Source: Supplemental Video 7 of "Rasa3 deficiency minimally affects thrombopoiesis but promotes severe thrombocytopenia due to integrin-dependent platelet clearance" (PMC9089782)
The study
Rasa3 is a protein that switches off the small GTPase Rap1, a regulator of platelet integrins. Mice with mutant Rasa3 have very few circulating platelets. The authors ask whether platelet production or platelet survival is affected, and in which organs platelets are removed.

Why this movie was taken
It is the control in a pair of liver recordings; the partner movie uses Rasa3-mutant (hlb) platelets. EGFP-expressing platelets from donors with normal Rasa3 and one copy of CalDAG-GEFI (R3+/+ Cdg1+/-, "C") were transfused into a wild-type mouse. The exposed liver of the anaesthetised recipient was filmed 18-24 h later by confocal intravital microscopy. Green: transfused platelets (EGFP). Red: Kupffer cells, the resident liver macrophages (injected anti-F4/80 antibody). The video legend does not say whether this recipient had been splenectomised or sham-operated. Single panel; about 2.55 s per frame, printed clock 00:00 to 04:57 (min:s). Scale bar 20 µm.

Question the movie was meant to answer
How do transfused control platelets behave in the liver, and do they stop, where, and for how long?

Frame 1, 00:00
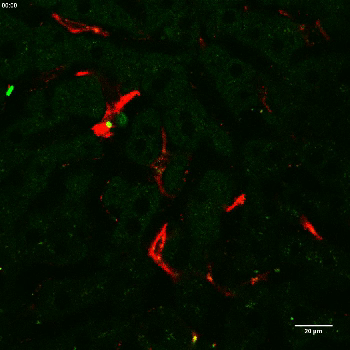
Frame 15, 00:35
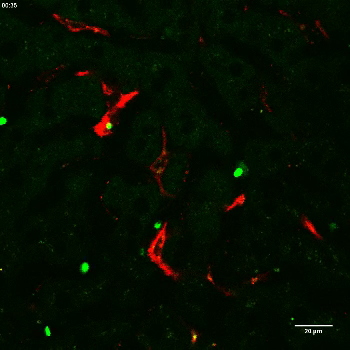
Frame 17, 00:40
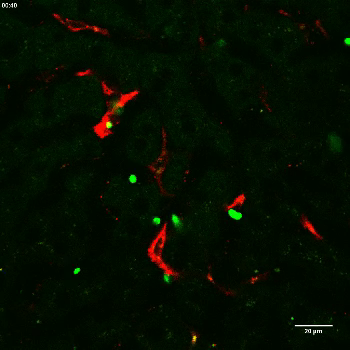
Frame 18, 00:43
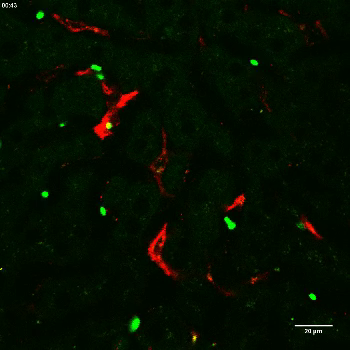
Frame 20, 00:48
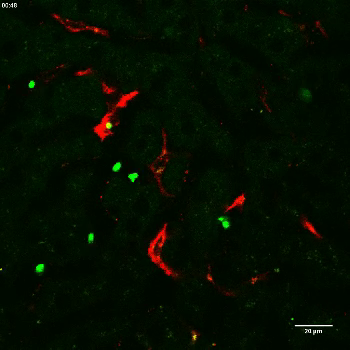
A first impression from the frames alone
The held spot loses F4/80 overlap in stages before it vanishes, as if the macrophage uncovers and then releases it. Seen: from 00:00 to about 01:49 the spot overlaps F4/80 and looks mixed. From about 01:56 it lies in a marginal notch with a nearly pure EGFP signal. It keeps that position until 03:20 and is absent from 03:23 without fading first. Inference: this order fits a platelet that is partly covered by macrophage membrane, then uncovered, then let go (a reversed or failed phagocytic cup). Digestion in place would not be expected to leave a bright spot that moves outward. Known: phagocytosis depends on continued receptor engagement, so a cup may stall if ligand is sparse. Alternatives are an overlying lamella moving away, a vesicle carried out of plane, or old EGFP-positive remains. One plane cannot show covering membrane above or below the spot.

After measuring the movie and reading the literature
Held platelet slides off macrophage, then disappears
In one mouse-liver recording, one platelet held against a macrophage for at least 200 seconds lost its colour overlap because it shifted about 2.6 micrometres to the cell's edge, not because the visible cell edge drew back, and it disappeared about 85 seconds later.

This is one event: one platelet-like spot on one Kupffer cell. The test that would settle its depth, a z-stack or a surface stain, cannot be run here.

Kupffer cells line liver sinusoids and catch platelets. A platelet that looks yellow on a red macrophage may be inside it, under a fold, or only above or below it. The first reader saw such a spot turn green before vanishing and proposed that the macrophage uncovered and released it.

The order is real. The spot is present in frames 1-80 and gone in frame 81 with no prior loss of total green. Red/green is flat at 0.81, then falls to 0.30 around frames 44-47; passing platelets have 0.08. But it is one main step, and the spot does not keep its place. It moves about 2.6 um outward during the step, then stays about 85 s.

Swapping masks between times separates movement from membrane change. A withdrawing cover should make the old site less red. It became redder in 9 of 9 threshold and window choices. The new site was already poorly red. Displacement accounts for about 88-100% of the loss, and the cell edge in that row stays put. Three usable landmarks show no matching jump.

Some measurements go the other way. At the strictest threshold, red at the new site falls by 8-15 units. A dim flap beside it fades over the same period. The spot dims at frame 45, so some movement in depth is likely. These leave room for a small membrane contribution.

I first took the redder vacated site as a hint of a pocket filling in. One of four control patches on the same cell rose more in the same window, so that support is withdrawn. A platelet sliding out from a pocket or under a fold is not excluded, only unsupported.

The best account is an adherent platelet that shifts to the cell's edge and then detaches. That it entered the blood is inferred; the bright object 20 um away in frame 81 is ordinary traffic. What moved the platelet is untested.

In the hlb movie 0 of 28 tracks show such a step, but low starting overlap and strong bleaching make this a weak test. Nothing is claimed about genotype or about platelets in general.

Supplemental Figure 4D arrows this very spot as adherent, in a recipient labelled splenectomised, and 4E counts such holds. The shift and loss are not described. Platelet capture by Kupffer cells is known. What remains is a single case of apparently reversible adhesion and a caution: loss of overlap need not be uncovering.

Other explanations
1. Membrane withdraws and uncovers a stationary platelet, then releases it (first reader), about 5%. For: the order of events; flap fading; a small residual fall in red at the new site (at most about 12% of the loss). Against: old-site red rises in 9 of 9 tests, the edge is fixed, the platelet is not stationary.

2. Platelet slides out from a shallow pocket or from under a fold that stays put, about 17% (including active expulsion, about 8%). For: mixed colour; old-site red higher after it leaves (+38 in fixed-footprint test). Against: one of 4 control patches on the same cell, which never held the platelet, rises more in the same window (+51), and control patches vary from -49 to +65 over time, so fill-in is not distinguishable from ordinary fluctuation.

3. Intracellular vesicle or old EGFP remains moved out of plane, about 5%. For: overlap, frame-45 dimming, no z. Against: about 85 s mostly outside red, then full-brightness loss.

4. Focus or stage drift, about 1%. Against: landmarks stable.

Caveat on yellow: 5 one-frame green objects over red (1 of 372 in the main movie, 4 of 221 in Video 8) have red/green 0.55-0.93. Mixed colour thus occurs without a long hold, but some may not be platelets.

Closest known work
Nearest: PMC9089782 (source; passages and figures opened). Same spot, arrowed as adherent. Left as new: only the description that it shifts to the edge and is later lost.

PMC8564511 (passages opened): platelets associate with and are phagocytosed by Kupffer cells after desialylation (CLEC4F). Same cell pair, outcome uptake; no live shift and loss in the passages read.

PMC10551749 (passages opened): Kupffer-cell clearance of desialylated platelets; uptake, not release.

PMC7527534 (review, passages opened): platelets dock on Kupffer cells in infection; Kupffer cells trap and remove aged platelets.

PMC5048169 (passages opened): intravital contact, arrest and engulfment of antibody-coated B cells; ends in engulfment.

PMC7948798 (opened and searched for incomplete uptake or release; no relevant passage): in vitro cup formation in 2-3 min.

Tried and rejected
- Retracting cover: came out against.
- Pocket fill-in: I first read the red rise as mild support; control patches on the same cell do not bear it out.
- 'Displacement explains the whole fall': narrowed to about 88-100%.
- Drift, focus, bleaching and bleed-through: do not explain the step.
- Passing object as trigger at frame 45: base rate 24%, no claim.
- Tracing the departed spot: not identifiable.
- First landmark script failed, rerun in a check.
- Spleen Videos 5-6 not opened: different organ and microscope.
- Ten literature searches found no report of this sequence; they cover open titles and abstracts only.

